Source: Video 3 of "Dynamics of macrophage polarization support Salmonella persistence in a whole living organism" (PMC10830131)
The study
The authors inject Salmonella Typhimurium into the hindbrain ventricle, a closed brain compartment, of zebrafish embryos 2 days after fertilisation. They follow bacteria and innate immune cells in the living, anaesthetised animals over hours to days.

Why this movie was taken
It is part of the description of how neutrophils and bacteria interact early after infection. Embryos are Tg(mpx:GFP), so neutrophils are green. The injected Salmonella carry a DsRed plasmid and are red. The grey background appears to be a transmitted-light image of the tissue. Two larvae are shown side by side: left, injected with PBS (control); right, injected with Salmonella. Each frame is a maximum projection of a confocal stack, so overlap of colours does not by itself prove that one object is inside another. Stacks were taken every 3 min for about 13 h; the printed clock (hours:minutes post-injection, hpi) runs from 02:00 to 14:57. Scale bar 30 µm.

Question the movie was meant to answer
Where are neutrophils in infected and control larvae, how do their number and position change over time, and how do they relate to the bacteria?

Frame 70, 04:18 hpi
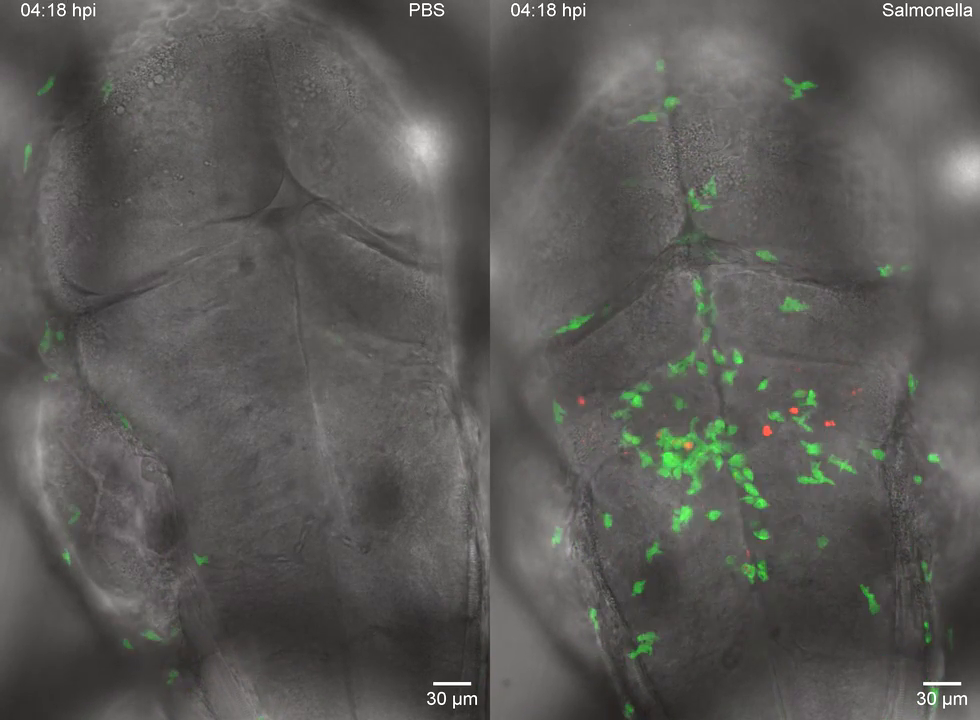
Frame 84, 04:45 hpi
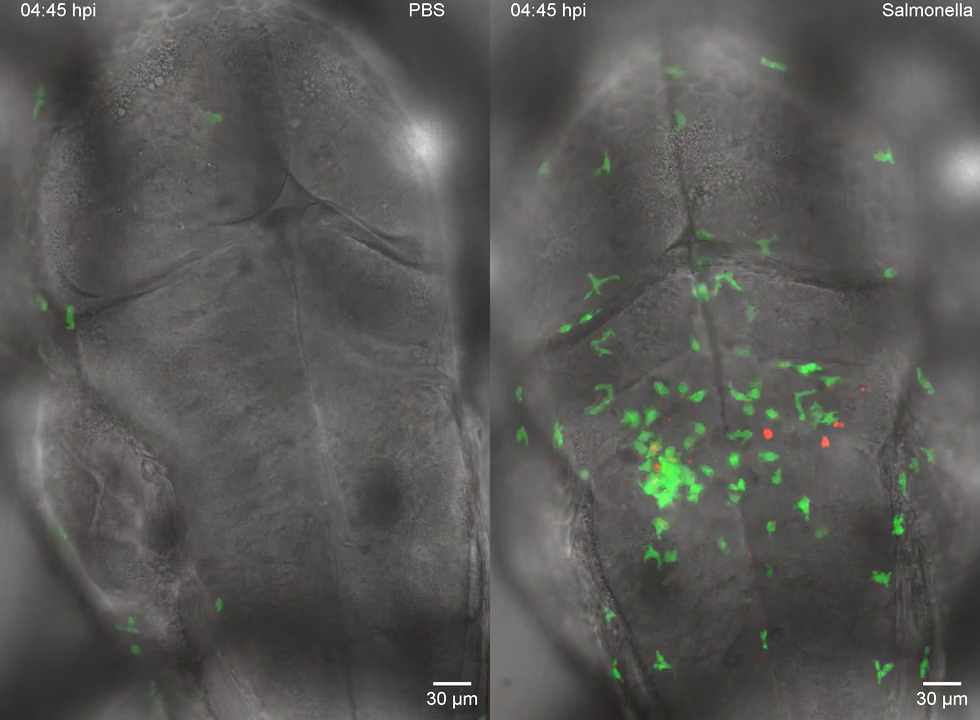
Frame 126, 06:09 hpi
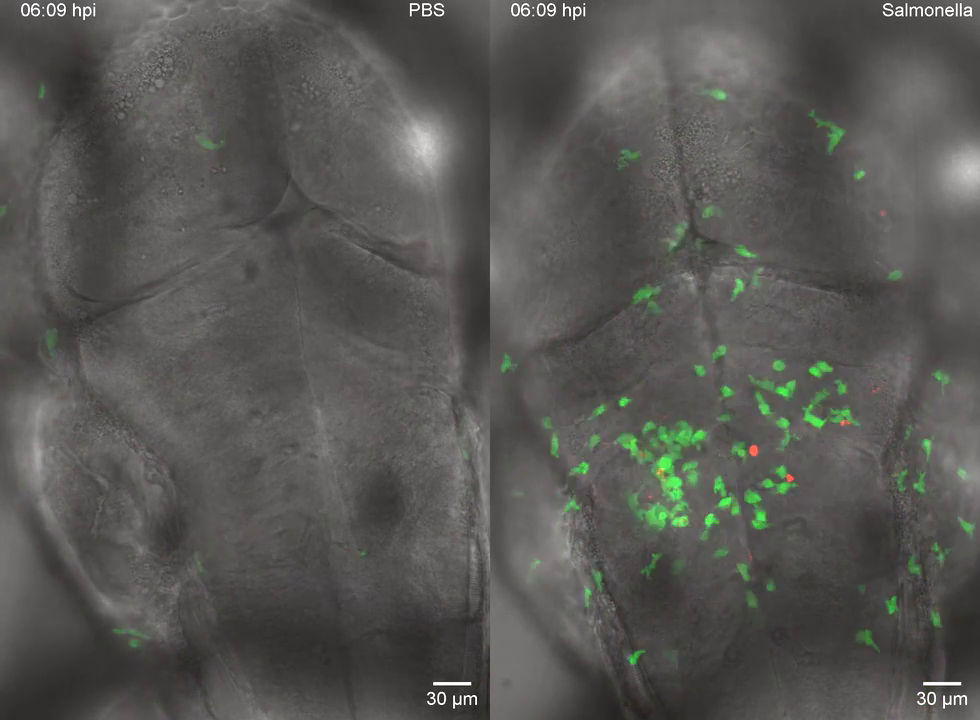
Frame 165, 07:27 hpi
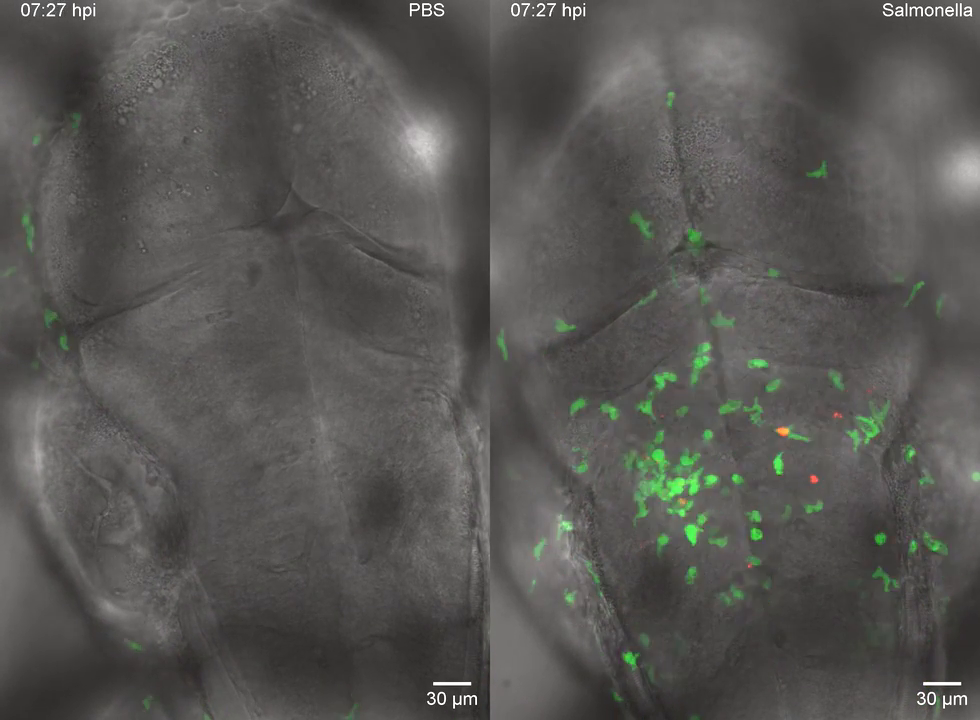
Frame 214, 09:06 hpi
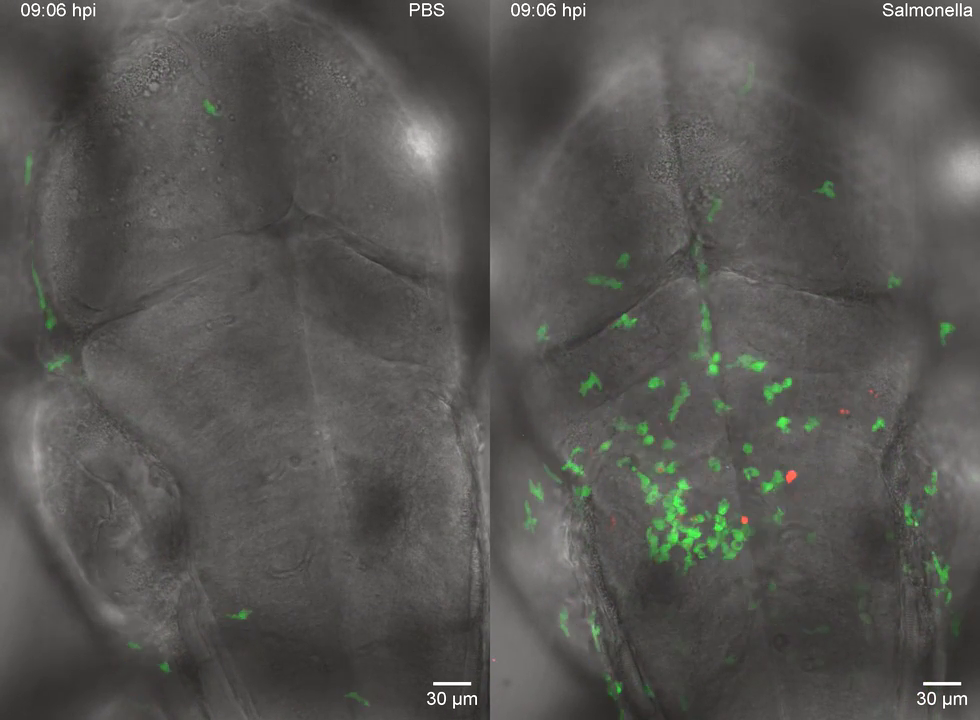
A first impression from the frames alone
Swarms re-form at nearly the same site in roughly hourly pulses. Seen: dense clusters recur near 05:00, 06:03, 07:09 and 08:03 and loosen between. Known: LTB4 relay and receptor desensitisation can start and stop swarms. Inference: a lasting stimulus plus a refractory period could make local swarming behave like a relaxation oscillator. Serial deaths of pioneer cells or repeated bacterial release could give similar spacing. Four peaks in one animal are too few to establish periodicity.

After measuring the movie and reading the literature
A neutrophil swarm tightens and loosens several times
In one infected zebrafish larva, a crowd of neutrophils beside brain bacteria packed together four times between about 5 and 8 hours after infection, only partly loosening in between and lying elsewhere for the last packing, with timing no more regular than chance would give.

What could not be settled comes first. There is one infected larva and no other movie sampled finely enough, so repeatability is untested. The cause of the pulses is also untested, and the one candidate that could be measured, closeness of bacteria, came out against being the trigger.

The first reader saw dense neutrophil clusters recur on the left of the infected hindbrain. All four reported peaks are in the pixels. With near-duplicate frames removed, local neutrophil density peaks at 04:54, 06:06, 07:09 and 08:03 at each setting listed, and the packing is plain by eye. Drift and brightness do not produce it, and the PBS larva has nothing comparable.

Two parts of the description need correcting. The swarm does not dissolve and re-form: in 3 of 3 troughs the area near its centre stays about twice the pre-swarm level. And 3 of 4 peaks share a site, while the fourth lies about 58 µm away.

The hourly rhythm is not supported. Intervals are 72, 63 and 54 min, a smaller peak at 04:21 breaks the series, and 0 of 22 autocorrelation tests are significant. Noise with the same short memory gives a 64-min mean spacing. The test would usually find a rhythm as large as the noise, but not one half that size.

The packing looks like local redistribution: centre and surrounding ring vary oppositely and total area does not rise with the peaks, though stacking of cells in the projection contributes. The swarm does sit near bacteria. A red body linked without reference to the swarm stays closer to its centre than typical neutrophils in 40 of 40 frames. However, their steps are uncorrelated, and red bodies are as near in troughs as at peaks. So co-location is shown; following and triggering are not. Irregular fluctuation is therefore the default reading. Serial pioneer death or bacterial release remains possible; red area leading density weakly favours it, untested for significance. Receptor desensitisation is reported to stabilise clusters.

The source paper reports recruitment, phagocytosis and decline. Fig. 3E happens to show the fourth compact phase, without comment. The nearest known work, in zebrafish tail wounds, already describes clusters that form, dissipate and re-form, and persistent swarms in other larvae. What is left is a new setting for a known behaviour, in one animal.

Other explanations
1. Relaxation oscillator (lasting stimulus plus receptor refractory period): about 5%. For: three intervals near one hour, steep onsets. Against: 0 of 22 autocorrelation tests significant, surrogates give the same spacing, an extra peak at 04:21, the fourth peak elsewhere. An oscillator half as large as the noise would be missed about 70% of the time.
2. Serial triggering by discrete events (pioneer-neutrophil death, repeated bacterial release): about 25%. For: abrupt onsets before 2 of 4 peaks; pioneer neutrophils seed swarms in zebrafish wounds. Against: red area on the swarm side falls (median 180 to 50 px) and no burst before pulses was demonstrated; the lagged correlation rises to 0.46 with red area leading by 15 min, the largest lag tried, which would favour this rival, but it has no significance test and may reflect the shared trend. Death: not testable here.
3. Imaging artefact: about 10%. Duplicates, lateral drift, transmitted brightness (mean 84.4, SD 0.8) and neutrophil brightness (68-76, no pulses) are excluded as causes. Axial movement and stacking of cells in the projection cannot be excluded for peak size.

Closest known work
PMC8298094 (Isles et al. 2021, eLife; opened, passages read), the nearest: same mpx:GFP zebrafish reporter. After tail-fin wounding 14% of larvae had short-lived clusters (<1 h) that formed and dissipated multiple times, described as dissipation and re-formation; 50% had persistent swarms lasting on average 2.17 h. It also shows a swarm around S. aureus in the otic vesicle. Left as new: in one larva, a swarm in Salmonella-infected hindbrain that loosens only partly and repacks over about 4 h.
PMC7372224 (Poplimont et al. 2020; opened, passages read): zebrafish swarming built by a seeding cluster with sustained calcium flux, contrasted with the pulsatile attractant release of slime mould; no support for an oscillator.
PMC8648768 (commentary on Kienle et al. 2021; opened and read): GRK2 desensitisation arrests neutrophils and stabilises clusters; without it cells move between clusters. Refractoriness here means stability, not periodic release.
PMC12444860 (not opened, abstract only): pulsatile PI3K on neutrophil phagosomes in zebrafish; subcellular, a different scale.

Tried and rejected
Periodicity: 11 density series in two windows against AR(1)-plus-noise surrogates, none significant; positive control and interval-regularity test. Swarm following a red body: a hand-linked track looked convincing (x correlation 0.86), but a blind automatic link gave no step correlation in 6 of 6 starts, so the claim was narrowed to co-location. Red bodies as trigger of each packing: equally close at peaks and troughs. Red-area bursts before pulses: inconclusive. Shuttling between left and right sides: weak (r = -0.40), and the right half's own peaks (04:15, 04:39, 05:33, 06:21, 08:24, 08:54) are not hourly. A first script returned nothing and was rerun. Replication in Video 4: hourly sampling, impossible.

